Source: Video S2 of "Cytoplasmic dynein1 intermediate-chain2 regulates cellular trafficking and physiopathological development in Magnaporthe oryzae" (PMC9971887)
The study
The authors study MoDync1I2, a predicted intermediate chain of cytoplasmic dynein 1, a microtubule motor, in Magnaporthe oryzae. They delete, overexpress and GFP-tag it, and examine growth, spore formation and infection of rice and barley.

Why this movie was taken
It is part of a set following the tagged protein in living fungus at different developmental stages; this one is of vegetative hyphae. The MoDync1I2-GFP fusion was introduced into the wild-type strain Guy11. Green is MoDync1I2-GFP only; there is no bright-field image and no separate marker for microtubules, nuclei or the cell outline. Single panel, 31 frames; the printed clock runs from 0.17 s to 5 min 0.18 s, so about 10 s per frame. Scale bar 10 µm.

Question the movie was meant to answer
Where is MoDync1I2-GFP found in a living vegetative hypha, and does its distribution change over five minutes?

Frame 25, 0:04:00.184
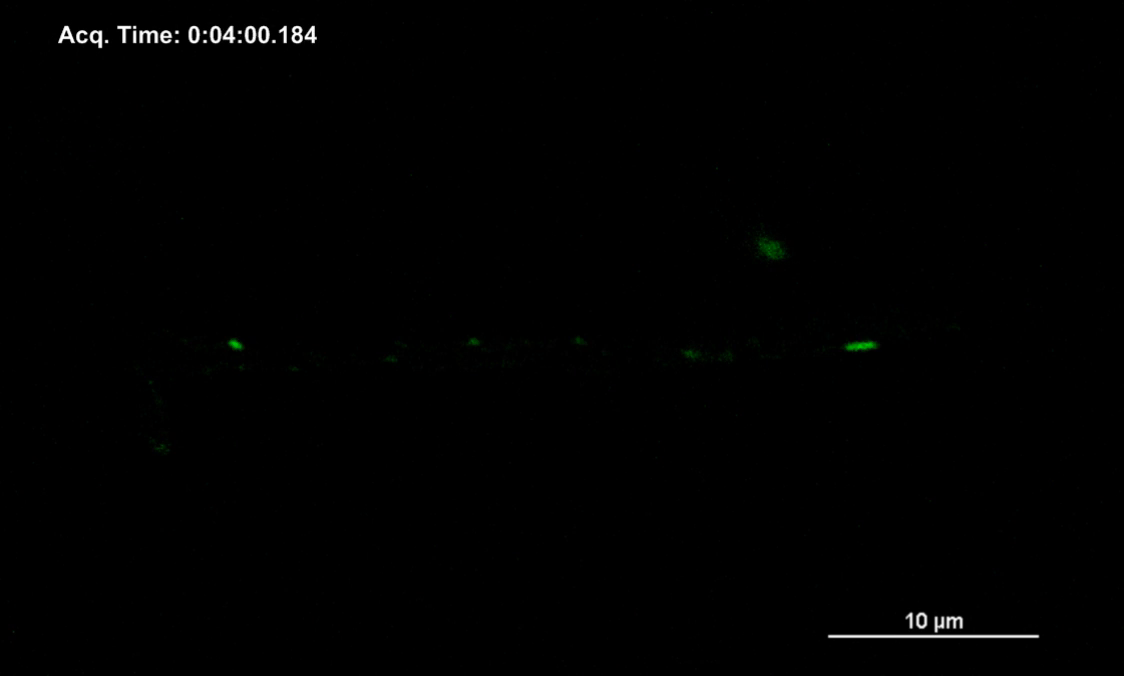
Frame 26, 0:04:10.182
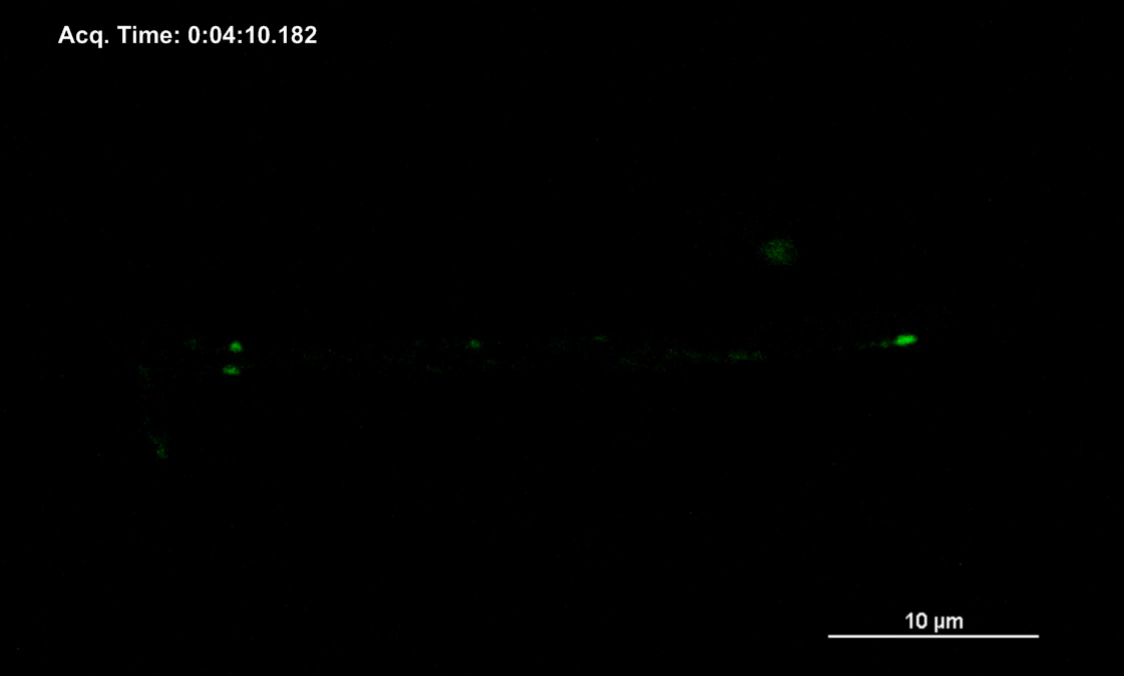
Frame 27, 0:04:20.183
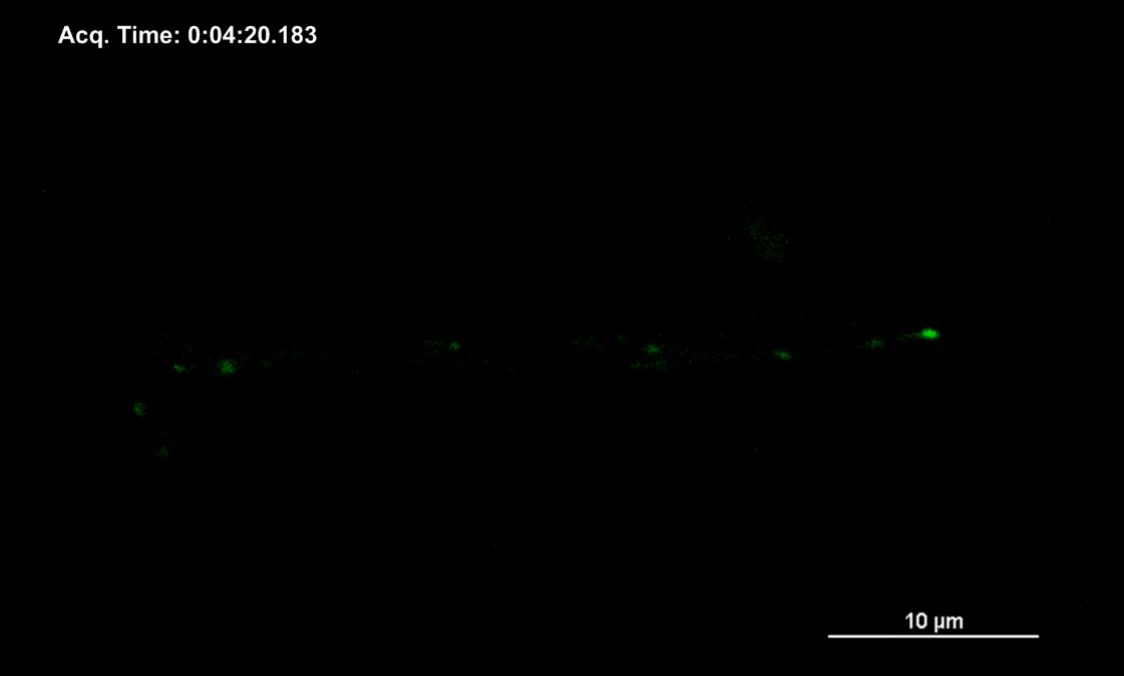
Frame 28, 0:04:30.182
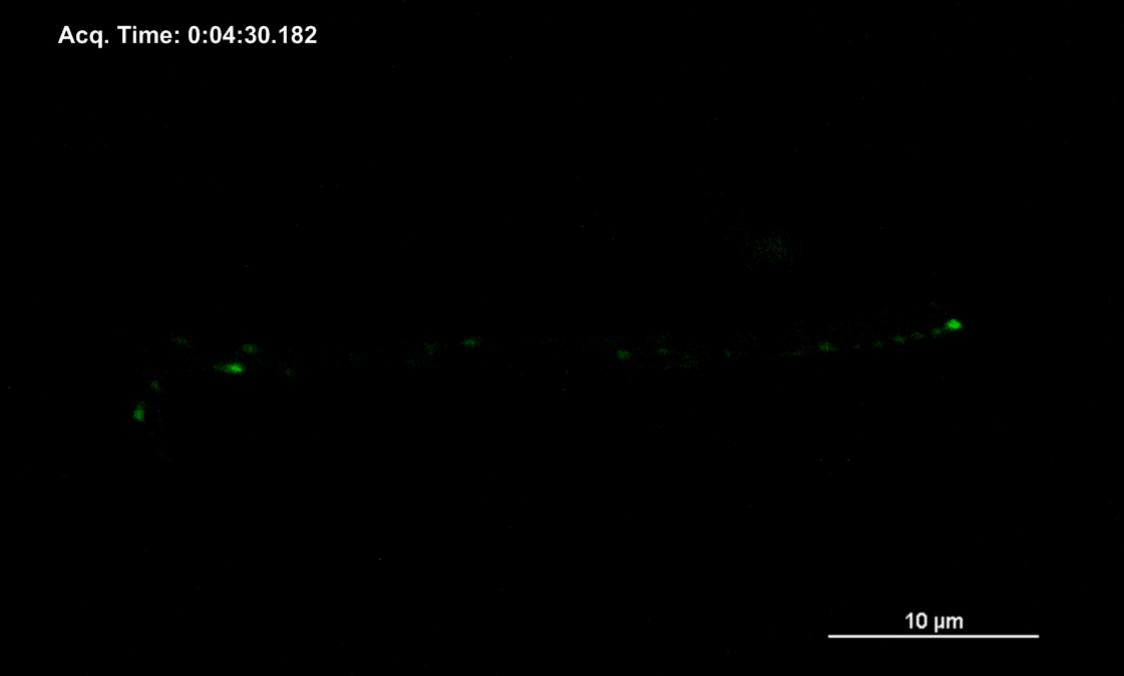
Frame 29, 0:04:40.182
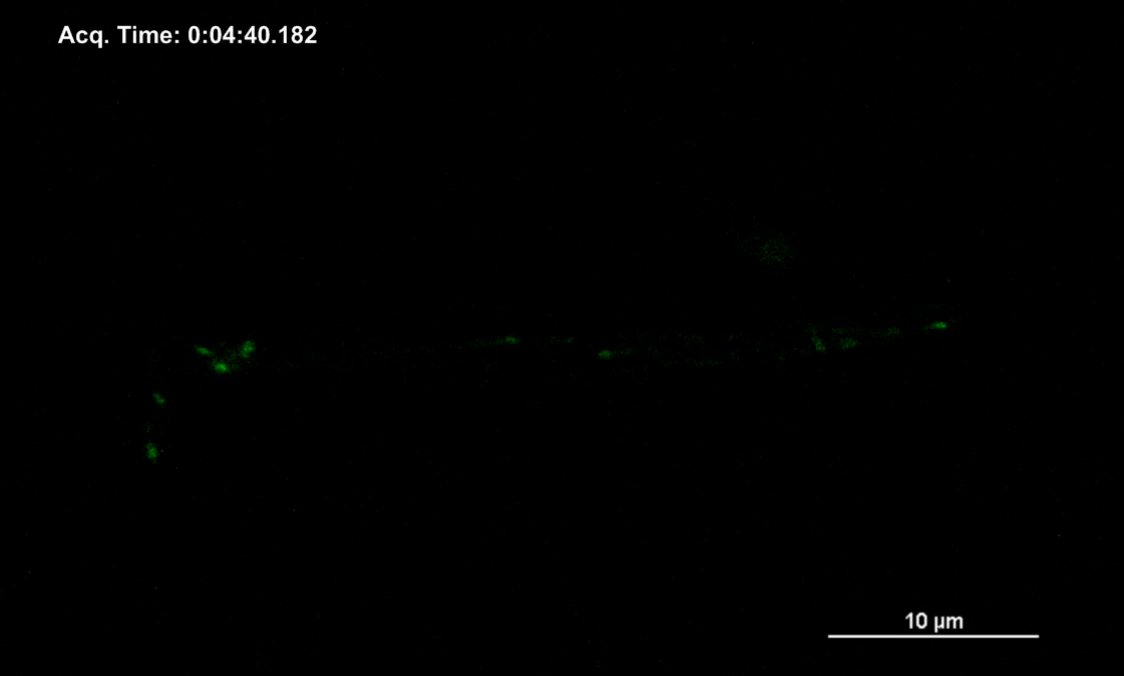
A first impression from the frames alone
A row of near-evenly spaced beads trails the docked tip comet in one frame only, then the tip signal drops and patches appear behind it. Seen: at 4:30 about four or five weak MoDync1I2-GFP beads, roughly 0.8-1 µm apart, lie in line behind the bright apical comet, with one more spot farther back across a larger gap. At 4:20 there was only one spot behind the comet. At 4:40 the beads are gone, the tip comet is dimmer, and diffuse patches lie 4-6 µm behind the tip. Known from other filamentous fungi: dynein waiting at plus ends can leave on early endosomes at speeds around or above 1 µm/s. Inference: the even spacing could be one fast particle sampled several times within an averaged exposure, so the single frame may record a dynein run that the 10 s interval otherwise hides. It could instead be protein clumped at intervals on the lattice, several vesicles leaving as a train, or a periodic scaffold. The row lies on the path the comet had just taken.

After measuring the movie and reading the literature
Row of motor-protein beads behind a hyphal-tip comet
In one of 31 frames of one rice blast hypha, five faint spots of the motor protein dynein sit about one micrometre apart behind a bright spot at the tip; they are more likely several separate dynein packets than one fast particle imaged several times, but the scan settings that would prove it are not published.

What cannot be tested comes first: the authors publish no scan settings, there is no second hyphal field, and no marker for microtubules or cargo. All below concerns one event in one hypha.

Dynein in fungal hyphae gathers as comets at growing microtubule ends near the tip and from there carries endosomes back; this is established in Ustilago and Aspergillus. The question was whether a row of beads behind one comet in Magnaporthe records a dynein run hidden by the 10 s interval.

The row is real, in 1 of 31 frames. At 4:30 five weak spots lie in line behind the comet, spaced 0.89-1.06 µm (mean 0.957, CV 7%). Four of five recur within 7 px in the separately encoded merge. Random spots give as regular a row somewhere in the movie in about 7% of runs on one track and 0.7% on two. The next spot back breaks the rhythm, and the row was picked by eye, so regularity is only suggestive. Shorter, uneven trails follow the same comet at 4:10 and 4:20. The tip loses most of its signal by 4:40, but little of it appears just behind, and the row precedes only 1 of 5 large tip drops.

The proposed reading, one particle sampled several times by frame averaging, is not supported. The test is a loose particle in the brightfield of the same recording that moved while being scanned. In 16 of 18 sampled rows it appears once, at a contrast at least that of fixed specks. Simulated averaging of two passes doubles about half the rows. This is one particle; its second body leaves two passes possible, but five beads would need five. The two channels may also have been set differently. If the scan was not averaged, the beads coexisted: 16 of 25 rows cross at least two.

The best reading, at about 0.65, is several separate dynein packets behind the comet. Whether they are leaving, arriving or stuck is untested. Clumps on the lattice remain possible (0.15), since signal stays near one or two bead positions ten seconds later. A periodic scaffold is unlikely.

The source paper states cytoplasmic and plus-end localisation; Figure 2A and the supplement text do not describe a row. Dynein leaving a comet is known in other fungi. What is left as new is a single near-even row, which cannot carry a general claim. Streaming at several frames per second with an endosome marker would settle whether the beads move.

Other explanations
1) One fast dynein run sampled by frame averaging: about 0.08. For: even spacing; 0.96 µm steps fit 0.3-1 s sub-frames at 1-3 µm/s. Against: the zigzag test (one particle), unequal bead strengths 3.5-14%, far spot off the rhythm. Shared rows alone are not evidence against it.
2) Protein clumped on the lattice or left by the comet: about 0.15. For: beads lie on the comet's path, trails in frames 26-27, and signal near one or two of five bead positions 10 s later. Against: the row as such does not persist.
3) True periodic scaffold: about 0.04. For: CV 7%. Against: 1 of 31 frames, last gap 1.48 µm.
4) Wavy microtubule crossing the focal plane, or codec/noise artefact: about 0.08. Codec is unlikely (both encodes, off-grid); focal waviness is untested in a single plane.

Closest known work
Nearest: PMC4148197 (opened, passages), review: dynein gathers at plus ends, is released and can bind early endosomes on its way to the minus end. Same: comet and release. Differs: Ustilago/Aspergillus, no evenly spaced row in the passages read. What is left as new: one frame with a near-even row, in Magnaporthe.
PMC5476193 (opened, passages): comet of about 55 dyneins with half-times about 98 and 10 s; no row.
PMC7649786 (opened, passages): Aspergillus comets and HookA-driven relocation to septa; no row.
PMC9802684 (opened, passages): without HookA dynein does not leave with cargo and tip signal is higher; no row.
PMC10932144 (opened, passages): Magnaporthe Mal3/EB1; searched words gave nothing on comets.
PMC9971887: source paper (opened).
PMC3741187: title and abstract only, Neurospora EB1 comets.
Searches for periodic dynein clusters and averaging artefacts found no match.

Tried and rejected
Codec grid: not locked to blocks, row also in the second file. Transfer of tip signal to the rear: only about 2,000 of 16,700 lost counts. Row as precursor of tip loss: precedes 1 of 5 large drops. Repeat of the 0.96 µm rhythm in the other 30 frames: none. First null with spots over the whole hyphal width: 2 of 60 runs with a chain of 6 or more; replaced by a track-confined null, which is less favourable. DIC drift is about 2 px by the end, too small to make beads. mmc4 and mmc6 gave no useful second test of averaging. My earlier use of shared rows as evidence against averaging was withdrawn: they bear on it only once averaging is excluded.

